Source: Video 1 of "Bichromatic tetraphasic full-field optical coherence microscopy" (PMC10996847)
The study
The authors build a label-free, full-field optical coherence microscope (BiTe OCM) that records backscattered light in one camera shot at four phase shifts and two colour bands (510-545 and 535-560 nm), and try it on cells, small animals, tumour tissue and leaves.

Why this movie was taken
It is part of the demonstration on live micro-animals. A live, unrestrained tardigrade (Hypsibius exemplaris) is filmed. There is no stain or fluorescent marker: grey level is dynamic OCM intensity, meaning fast fluctuation of the backscattered light (about 1.67-5 Hz) computed from six frames, so bright means a strongly fluctuating signal. Light comes from an optical section about 5 µm thick; parts outside it contribute little. Single panel; the paper does not say which colour band is shown, or whether the focal plane is shifted during the movie. Acquired at 10 frames per second; the printed clock runs from 0.10 to 59.80 s over 200 frames, about 0.3 s apart (the caption says 90 s). Scale bar 20 µm.

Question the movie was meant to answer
What can be seen of a live, unrestrained tardigrade over time in this contrast, and can it be followed within the field of view?

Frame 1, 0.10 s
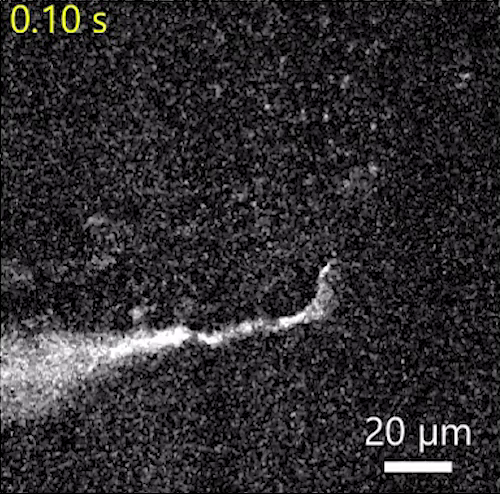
The animal is *Hypsibius exemplaris*, a water-dwelling tardigrade with four pairs of clawed legs. Adults are known to reach a few hundred micrometres, so this field, about 150 µm across, would hold only part of a full-grown one. A flexible cuticle over a thin epidermis encloses a fluid-filled body cavity containing the gut, gonad and free storage cells. Muscles of single cells pull on the cuticle against the pressurised fluid, bending the trunk and moving the legs; body movements also stir the fluid and storage cells, as there is no heart. The movie asks how much of this shows without a label in an unrestrained animal. Fluctuation can come from whole-body motion, shifting contents or activity inside cells, and the signal alone does not separate them.

At this moment only a small part of the animal gives a signal above background. A strongly fluctuating band a few micrometres thick runs for tens of micrometres, broadens into a diffuse patch where it leaves the field, and hooks sharply at its other end. It is probably body wall moving through the thin section, with the patch a more obliquely cut flank; the hook could be a body contour or a limb. Head, gut and claws cannot be identified, so orientation is unknown. The dark surroundings may be water or tissue that is out of section or quiet.

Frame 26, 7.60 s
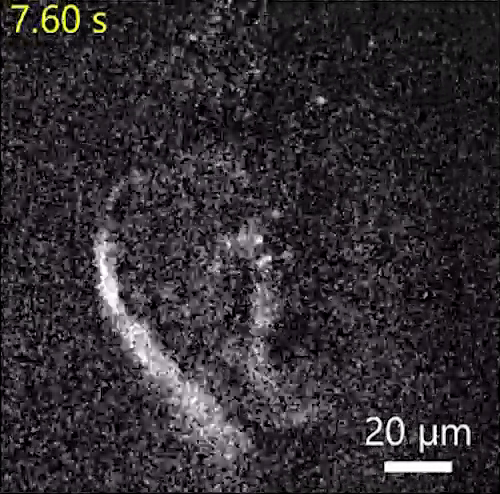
The tardigrade is bending, turning or rolling through the optical section, so different cuts of its body appear in quick succession. By 2.5 s the body wall curves round a blunt end and nearly closes into an outline about 50 µm wide, a plausible width for its trunk. That makes the earlier hook more likely a body contour than a limb, and puts tissue on its concave side. Up to then the blunt end often fluctuates most strongly, probably because it sweeps fast.

By 3.4-3.7 s a rounded section about 75 µm across lies within the field, with a projection that may be a leg. The outline breaks up at 4.3 s but re-forms at 4.6-4.9 s as a C whose two rounded ends lie about 75 µm apart, as a curled body would look. From 5.5 to 7.3 s material lying within this outline mostly fluctuates more than the outer wall, and a blunt lobe, perhaps a leg, stands out at 6.7-7.0 s. By 7.6 s one long flank dominates again, with a weaker streak inside. Single-cell muscles working against the fluid-filled cavity probably drive this, although a focal shift could add to it. Gut, storage cells and folded wall cannot be told apart.

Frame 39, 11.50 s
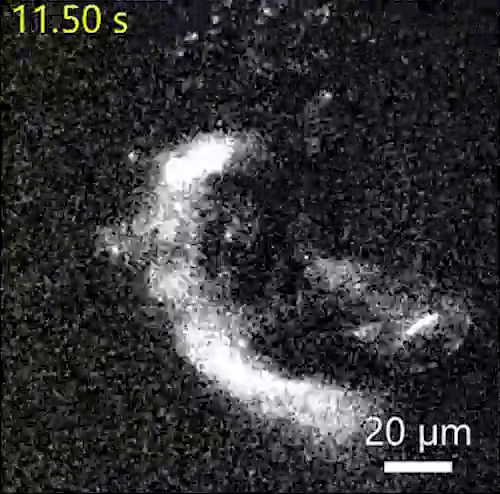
The tardigrade swings its trunk one way and then back, as an animal bending in place would, rather than crawling across the field. From 7.6 to 8.8 s the flank sweeps through roughly a right angle, and by 10.3 s it has returned to about its starting direction. Muscles shortening on alternate sides, against the pressurised body fluid, would give such a reversal. Tardigrades on smooth surfaces are known to flail when their claws find little grip, which may apply here.

At 10.9 s fluctuation nearly collapses, yet a thin trace of the wall remains close to where it was. A brief pause fits better than departure from the section, though a focal change is possible. This supports the view that body motion supplies most of the signal.

By 11.5 s the wall moves strongly again and forms a deep curve. Opposite it, a faint rounded part holds a straight, rod-like reflector about 10 µm long: possibly a claw on a leg, or a stylet or part of the buccal tube if this is the head.

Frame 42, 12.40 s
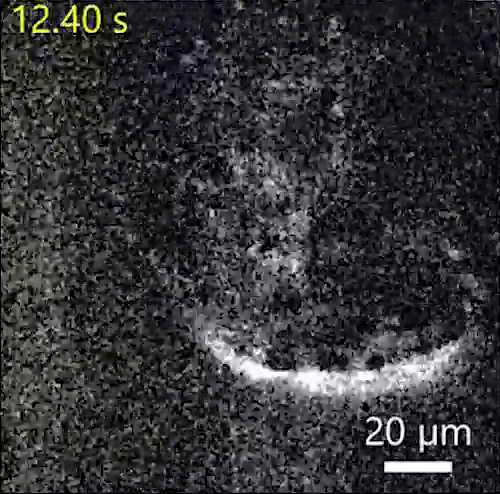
The tardigrade is moving one part of its body at a time rather than shifting as a whole. At 11.8 s the wall at the upper bend still fluctuates strongly while the lower flank fades. The rounded part opposite now shows as a tapered lobe about 45 µm long, with bright streaks near its tip. That shape favours a leg bearing claws, although a head remains possible; the streaks are gone by 12.1 s, so the lobe has probably stilled, turned or left the section.

At 12.1 s the animal nearly pauses again, leaving a thin, broken outline. By 12.4 s the lower wall fluctuates strongly along an arc about 80 µm wide, almost where it lay at 12.1 s, so this stretch probably flexes or trembles in place. Separate contractions of single-cell muscles could produce such a local switch, though tilt or refocusing could too. Faint patches inside the arc may be gut or storage cells, but the raised background makes this uncertain.

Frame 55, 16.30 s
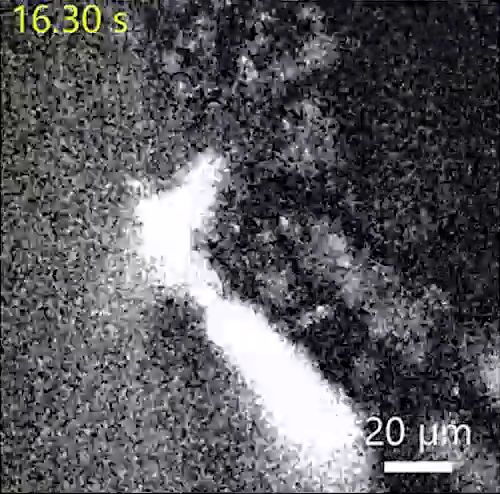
The tardigrade goes through another cycle of bending, near-pause and renewed movement, and the last is the strongest so far. The arc at 12.4 s is gone by 13.0 s, so the wall there was probably turning or leaving the section rather than trembling in place. By 14.5 s the wall forms a sharp angle. At 15.1 s mainly short streaks and patches fluctuate, and at 15.4 s the angled wall is only a thin trace near its earlier line, as a pause would leave it. Some streaks, about 8 µm long, could be claws or wall fragments; a straight one about 50 µm long at 15.1 s lies outside the angle and may be debris.

Movement then passes between two flanks. One lights up at 15.7 s; at 16.0 s it is weaker, while the formerly quiet wall shows as a thin streak about 30 µm away. Because both are visible at once, they are probably opposite flanks rather than one wall that swept across. The second flank dominates at 16.3 s as a band about 23 µm thick, roughly 7 µm further out. That thickness is probably mostly the distance swept during the six-frame calculation. Its bent end recalls the angle at 14.5 s, perhaps a body fold or leg base. Faint patches alongside may be gut or storage cells pushed along as muscles bend the fluid-filled trunk, though a focal change remains possible.

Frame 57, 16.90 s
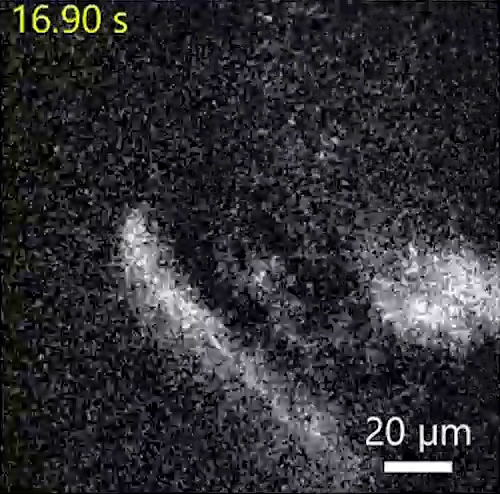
The tardigrade's fast stroke slows to near-rest within about half a second, and movement then appears in another part of the body. The strongly moving flank shifts outward by another 7 µm or so to 16.6 s but by only 2-3 µm more to 16.9 s, while its band narrows from about 23 to 15 µm and then thins further. A band that thins as the wall slows supports the view that the earlier thickness was mostly swept distance. By 16.9 s it is a faint, smooth curve nearly 100 µm long. Muscles there have probably stopped pulling hard, although the background dims too, so not all of the fall need be the animal's. The bent end is gone: a fold may have opened out, or that part stilled or left the section.

More than 50 µm across from the flank, a diffuse patch at least 35 µm wide appears between 16.6 and 16.9 s. It could be a leg, the opposite flank cut obliquely, or gut or storage cells shifted by body fluid; its blurred edge and position at the field border do not decide. A tilt or focal change could produce the same switch.

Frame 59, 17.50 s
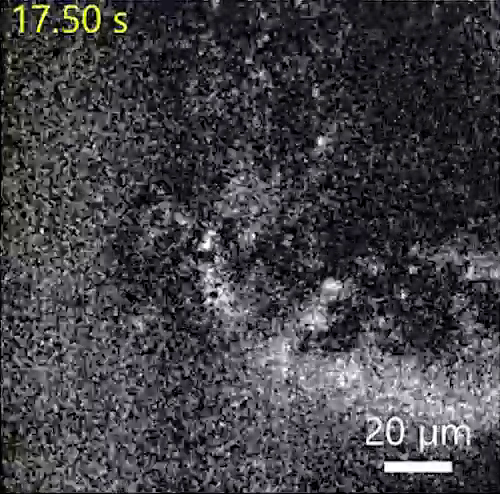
The tardigrade starts another bend, one end of the flank moving before the other. By 17.2 s the stretch nearer the field border has swung about 10 µm toward the concave side while the far end holds its place. By 17.5 s the visible far stretch lies about 20 µm further inward, turning a shallow curve into a deep, broken angle. Muscles shortening on the concave side, one group after another, would fold the fluid-filled trunk this way, although rolling could replace one cut of wall with another.

The diffuse patch is gone by 17.2 s, leaving only a weak streak near its site at 17.5 s. It therefore probably stopped or left the section, and its identity stays open. A knob about 13 µm wide appears inside the flank at 17.2 s, followed by two spots, each about 5 µm, roughly 10 µm away. These could be storage cells pushed along by body fluid, a limb tip or folded wall. Raised background makes the faint wall hard to trace.

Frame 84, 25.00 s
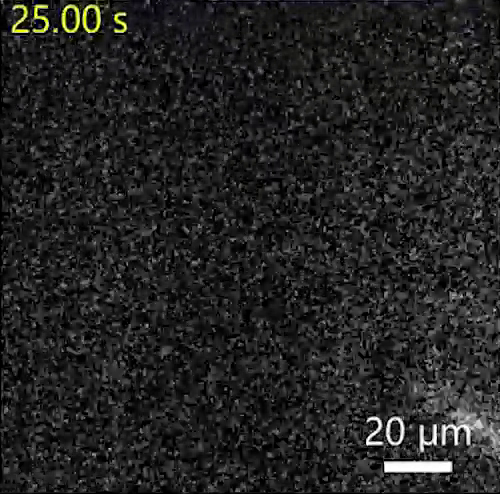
The tardigrade moves in short bursts for about five seconds, with near-rests at 19.3 and 20.5-20.8 s, then probably withdraws most of its body from this section. At 18.7 s one flank fluctuates strongly, ending in a small rounded loop that could be a limb or folded wall. By 19.9 s two roughly parallel bands lie 30-35 µm apart, plausibly opposite walls of a tapered trunk or a trunk beside a leg; at 20.2 s only one wall moves strongly.

After a weaker, broken contour at 21.1 s, a lobed mass fluctuates near the field border from 21.4 to 22.0 s, and at 22.3-22.6 s it is replaced by an intense oval about 20 by 35 µm beneath a fainter patch. A leg stroke or a shifting mass of gut or storage cells could produce it. A pumping pharynx is a similar size, but no buccal tube or repeated beat identifies one.

The oval is gone by 22.9 s. Patches flicker at the border, and at 25.0 s only a diffuse one remains. Unlike the pause at 10.9 s, no wall trace persists, so departure by crawling, bending or tilting fits better than stillness alone; refocusing remains possible.

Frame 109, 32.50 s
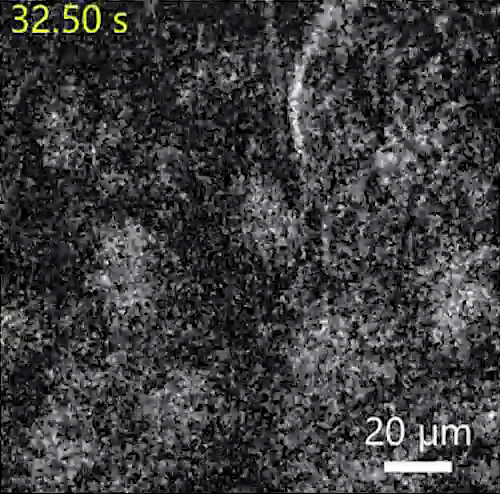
The tardigrade had not gone far: it works at the field border for several seconds, alternating movement and near-rest. Diffuse patches at 26.2 s give way by 27.4 s to a flank with a forked, hooked end, perhaps a leg base or cuticle fold. At 28.9 s, and again at 29.5 s, the wall sweeps hard round a bend, as single-cell muscles flexing the trunk would make it. It weakens to a thin trace at 30.1 s, then fluctuates strongly again at 31.3 s within a few micrometres of that line, so this stretch probably paused and restarted.

At 32.2-32.5 s the border flank is gone and something of another kind appears across the whole field: a line curving for about 45 µm, a fainter straight line beside it, and patches some 15-25 µm across on both sides. None of it shows at 31.9 s. The two frames look alike and share part of their raw images, so this was probably one brief event. The straight line lies close to where a streak stood outside the animal at 15.1 s, so both lines may be stationary debris or a chamber surface made to fluctuate by a jolt or refocusing, rather than body wall. A point reflector keeps its place between 24.7 and 29.2 s, which argues against the field having been moved sideways to follow the animal in that time.

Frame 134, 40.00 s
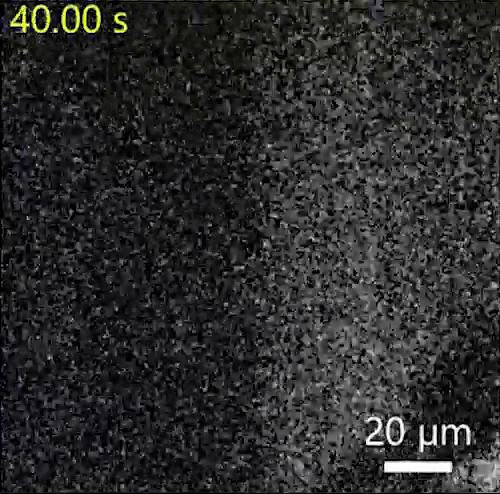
The tardigrade is still at the edge of this section, where a small part, perhaps a leg or flank, comes and goes. The field-wide lines and patches are gone by 32.8 s, and at 33.4 s a flank about 50 µm long fluctuates strongly at the border, within a few micrometres of its place at 31.3 s. The animal had therefore probably stilled or been briefly out of section rather than moved away. From 34.9 s the signal shrinks to spots and a patch near the corner, about 15 µm across by 40.0 s. Such intermittent signal would suit leg strokes or trunk bends just outside the field. The broad haze drifting across is probably background, not tissue.

At 38.8 s a straight line nearly 50 µm long appears, with weak field-wide patchiness, and is gone by 39.1 s. It lies within about a micrometre of the streak seen outside the animal at 15.1 s and, faintly, at 21.1 s, although the animal has moved by tens of micrometres since. It is therefore probably a stationary object, such as debris or a mark on the chamber, made to fluctuate by a jolt or refocusing. This makes body wall an unlikely reading of the neighbouring curve at 32.5 s, and shows no lasting sideways shift of the field to follow the animal.

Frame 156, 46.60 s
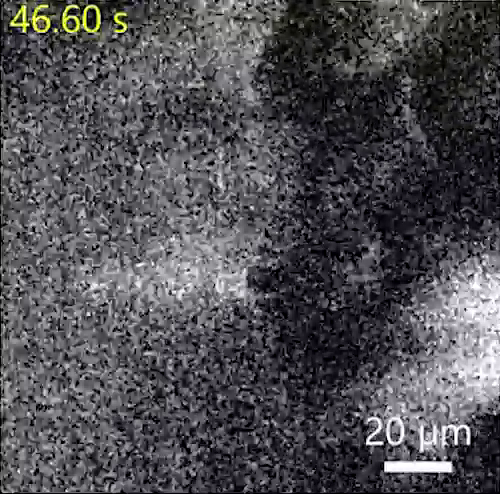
The tardigrade stays mostly outside this section for about five seconds, with only its edge dipping in, and then something large moves suddenly. At 41.2 s a cluster of spots, each a few micrometres across, fluctuates at the border. By 42.1 s the spots form a looser chain nearer the corner, and by 44.5 s only traces remain. Slow leg or flank movement would explain this, and the spots could be claws, cuticle folds or storage cells.

At 46.0-46.3 s, faint patches up to about 30 µm across and a few points start to fluctuate tens of micrometres inside the field. Two of the points keep their places within 1-2 µm, one of them where a point had shown since 24.7 s, so they are probably stationary and the field has not been moved sideways. The animal passing just above or below the section could disturb them, though a focal change could too.

By 46.6 s a smooth patch spans about 45 µm of the border and reaches about 25-30 µm inward. A flank or leg stroke cut obliquely, or just out of section, could give such size and brightness without a sharp wall. Fluctuation also rises over half the field, with a faint line about 20 µm long far from the patch, so a jolt or refocusing may contribute. The animal's return is likely but not yet established.

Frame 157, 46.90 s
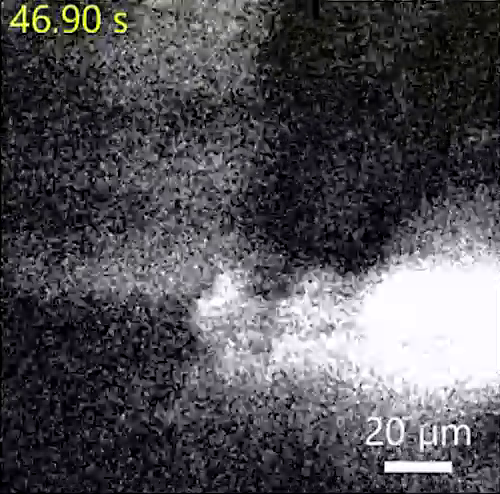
The tardigrade is probably swinging part of its body back into this section, in one of the strongest movements so far. The smooth patch at the field border intensifies within 0.3 s until its core, about 40 µm across, saturates, and weaker fluctuation extends to roughly 90 µm inside the border. Meanwhile signal falls over much of the rest of the field and the faint distant line disappears, so a jolt shaking everything at once now looks less likely; local animal movement fits better, although a focal change could still contribute.

Single-cell muscles working against the pressurised body fluid could drive a leg, flank or body end inward this fast. The saturated core hides any wall, gut or claws, so it cannot be identified. A separate patch about 12 µm wide near the inner end could be a limb tip or folded cuticle. Because the signal sums several frames, the 90 µm reach probably includes swept distance and out-of-section haze rather than tissue alone.

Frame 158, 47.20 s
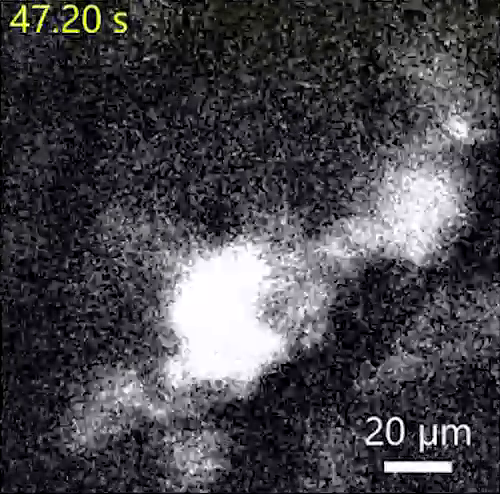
The tardigrade now has moving parts across most of the field, so a return of much of its body into or near this section is better supported than a single limb stroke at the border. The saturated core there is gone within 0.3 s, and an intense patch about 33 by 42 µm now lies roughly 60 µm further in. If the same tissue travelled, it moved at about 200 µm/s, more than three times the mean walking pace of this species on gel, about 0.23 body lengths or 58 µm per second (PMC11410187), so a body swing would fit better than a walk. However, the small patch seen earlier already lay at this new site, so it may be the edge of this larger mass rather than a limb tip, with motion passing from one body region to another.

Weaker patches flank the core in a slanting chain about 150 µm long, plausibly a trunk with its legs: two diverge at one end, and a spot about 6 µm wide near the other could be a claw. No continuous wall joins them, so orientation stays unknown. Trunk muscles bending the body could produce this, though refocusing could too.

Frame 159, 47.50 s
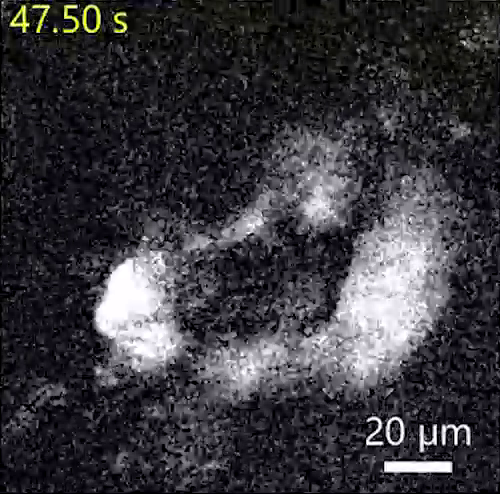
The tardigrade probably rolls or bends so that the section now cuts through a different part of it, leaving moving tissue around a quiet centre. Within 0.3 s the saturated core gives way to a broken ring about 105 µm long, and much of the core's former site is now dark. The two long sides lie roughly 40 µm apart, plausibly opposite walls of a trunk around an interior that fluctuates little. A body curled around a pocket of water would look similar.

A smaller saturated mass, about 18 by 24 µm, lies nearly 30 µm beyond the old core. If it is the same tissue, it moved at about 90 µm/s, while a patch about 30 by 60 µm appears at the opposite end. Trunk muscles flexing the fluid-filled body could move both ends together, though a focal shift could also turn a glancing cut into a hollow one. The slanting chain and its diverging "legs" have mostly gone, so reading it as a trunk with legs now looks weaker.

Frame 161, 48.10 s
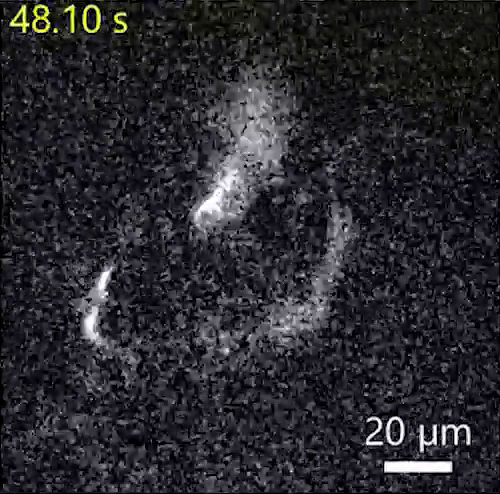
The tardigrade is braking after its fast swing: motion is dying down along much of a body outline that otherwise holds together. By 47.8 s the blurred masses at both ends shrink to thin arcs, so their earlier bulk was probably mostly swept distance or out-of-section haze. One arc lies on the outer edge of its former mass and the other on the inner edge of its own, as if both walls had swept the same way. By 48.1 s the leading wall, about 3 µm thick, has barely moved, while the trailing wall has advanced about 5 µm. Muscles may be shortening the trunk slightly behind a stalled front, though tilt or refocusing remains possible. The interior stays quiet, still fitting either a trunk or water inside a curled body.

Between these walls, a lobe about 45 µm long lights up, its sharp end having shifted about 8 µm in the same direction. It could be a leg or folded flank; because the sharp end faces the outline, claws there seem less likely.

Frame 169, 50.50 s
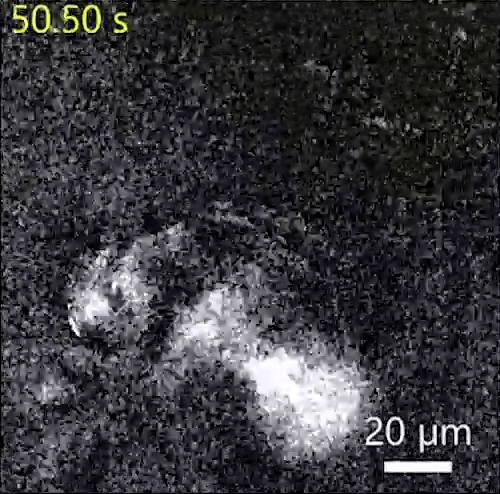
The tardigrade keeps one blunt end fairly still while the rest of its trunk flexes behind it. That end creeps outward by only about 8 µm between 48.4 and 50.2 s, while tissue behind it changes place by tens of micrometres. So the front had slowed rather than stalled, and a hold or pivot there is possible but unproven; claws and head remain unseen. At 48.4 s its wall forms a C about 50 µm tall that meets the lobe; by 50.2 s it runs on into a strongly moving crescent. The lobe was therefore more likely flank than leg.

The wall has faded by 48.7 s, and at 49.0-49.3 s a band about 90 µm long fluctuates nearly in place, with a ring about 10 µm wide in it, perhaps a storage cell or part of the gut. At 50.5 s the crescent has given way to patches within the outline and a saturated mass about 35 µm across, so muscles probably flung the trunk the other way and pushed its contents along. Moving material inside the outline favours a trunk over the water pocket I allowed earlier, although rolling or refocusing could also swap wall for interior.

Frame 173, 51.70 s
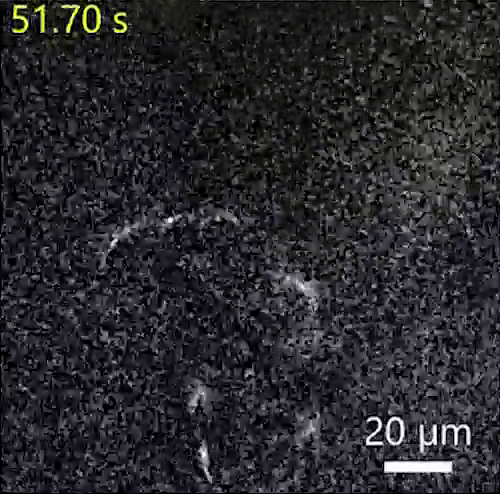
The tardigrade finishes its swing and settles within about a second, its outline drawing in from both sides as activity passes from the blunt end to the opposite flank and then fades. By 50.8 s the saturated mass has shrunk to a spot about 10 µm wide, so most of it was probably swept distance or haze. The blunt end's wall again forms a C, now about 10 µm further back than at 50.2 s, which weakens the idea that this end is firmly held, and a faint flank appears roughly 75 µm across. At 51.1 s that flank fluctuates hard along about 70 µm and lies about 8 µm further in, consistent with trunk muscles pulling it toward the concave side.

Patches inside, some in a loose ring, may be gut or storage cells stirred by the stroke, which again favours a trunk interior. Flank and contents fade together by 51.4 s, as expected if body motion drives both.

At 51.7 s thin wall pieces remain near their earlier course, suggesting a pause rather than departure, though refocusing remains possible. A new spindle about 13 µm long could be a claw or a wall fragment.

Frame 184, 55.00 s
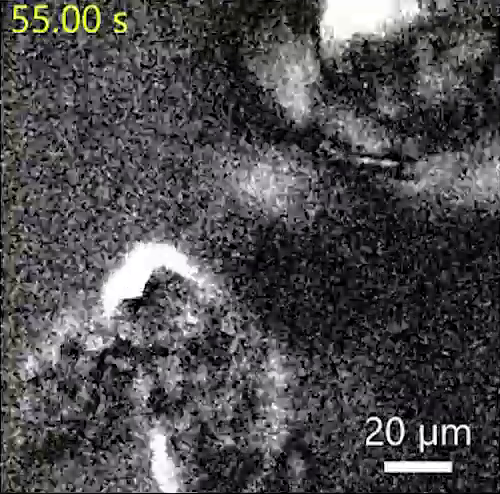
The tardigrade's pause was brief: its trunk moves again, and a second rounded part enters opposite the blunt end. Fluctuation moves from the outer flank at 52.3 s to the blunt end by 52.9-53.5 s, back to the flank at 53.8 s, and by 55.0 s saturates the blunt end. Opposing single-cell muscles could rock the trunk this way. Its tip has meanwhile drawn back about 10 µm, and the flank has moved in by a similar amount after 53.8 s, suggesting shortening or bending, though tilt could contribute.

The second contour advances about 25 µm inward from 52.3 to 52.9 s and by 54.4 s forms a smooth wall over 60 µm long, with patches inside. It may be another region of the folded animal or a large leg; a second animal cannot be excluded.

An elongated signal recurs deep inside the first outline, so the earlier spindle may be gut rather than claw. At 55.0 s fluctuation rises widely, so a jolt or refocusing may add to it.

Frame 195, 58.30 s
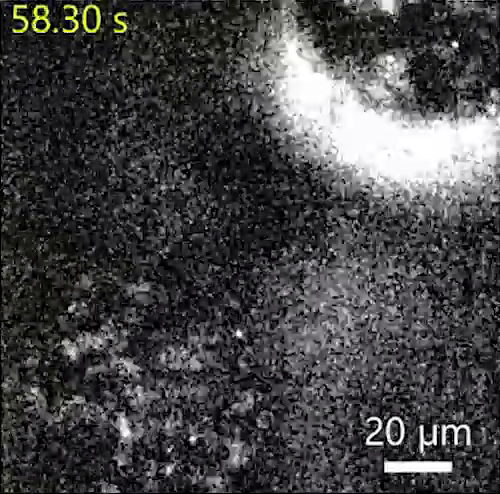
The tardigrade's main effort passes from one rounded part to the other: the blunt end quietens while the second part makes two strong strokes. The first comes at once. By 55.3-55.6 s the side of the second part reaches about 20 µm further into the field than at 54.7 s, and at 55.3 s its lower wall lies about 10 µm further out; by 56.2 s most of this is undone. The widespread fluctuation of 55.0 s, gone by 55.3 s, coincided with this fast movement, so it may be out-of-section haze from the stroke, and a separate jolt need not be assumed. The blunt end thins to a 20 µm wall fragment and vanishes by 56.5 s, having stilled or left the section.

The second part's wall then stays within several micrometres of its place until 57.7 s. At 58.3 s it saturates in a band nearly 20 µm thick, reaching both sides of its former line. A back-and-forth flexing by single-cell muscles fits better than a one-way sweep, though refocusing could contribute.

Loose spots now fluctuate where the blunt outline was, possibly storage cells or gut stirred by body fluid if both parts belong to one animal. The elongated signal there persists, 37-45 µm from a matching streak at 56.2-57.1 s, so it could be an opposite wall rather than gut.

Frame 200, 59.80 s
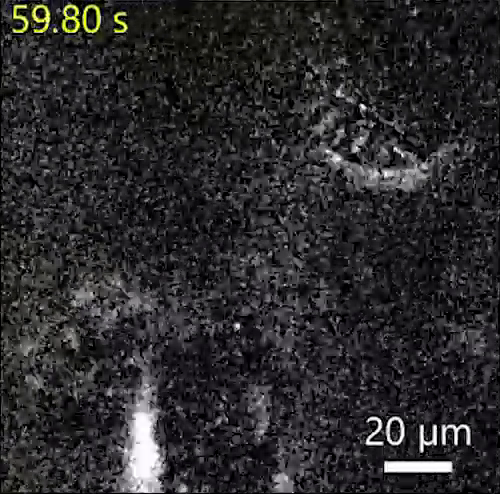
The tardigrade keeps working both visible parts in short bursts, and as the movie ends its effort passes from the second rounded part back to the first. The second part's wall fades steadily to 59.2 s, saturates again along about 65 µm at 59.5 s, then collapses to a thin, broken arc. That arc lies only about 5 µm beyond the midline of the 58.3 s band, close to the band's outer edge, and now turns back before the field border. The wall has therefore probably come to rest near the outer limit of its strokes, or tilted to show a narrower end; short streaks inside could be folded wall, gut or storage cells.

In the first part, two streaks 30-40 µm apart fluctuate together at 59.5 s, with patches between them; by 59.8 s only one remains strong. This favours opposite walls over gut, and muscles pulling on one side could cause the switch, though refocusing could too.

The animal's movement can therefore be followed in this contrast, but quiet tissue fades and no organ is securely identified.

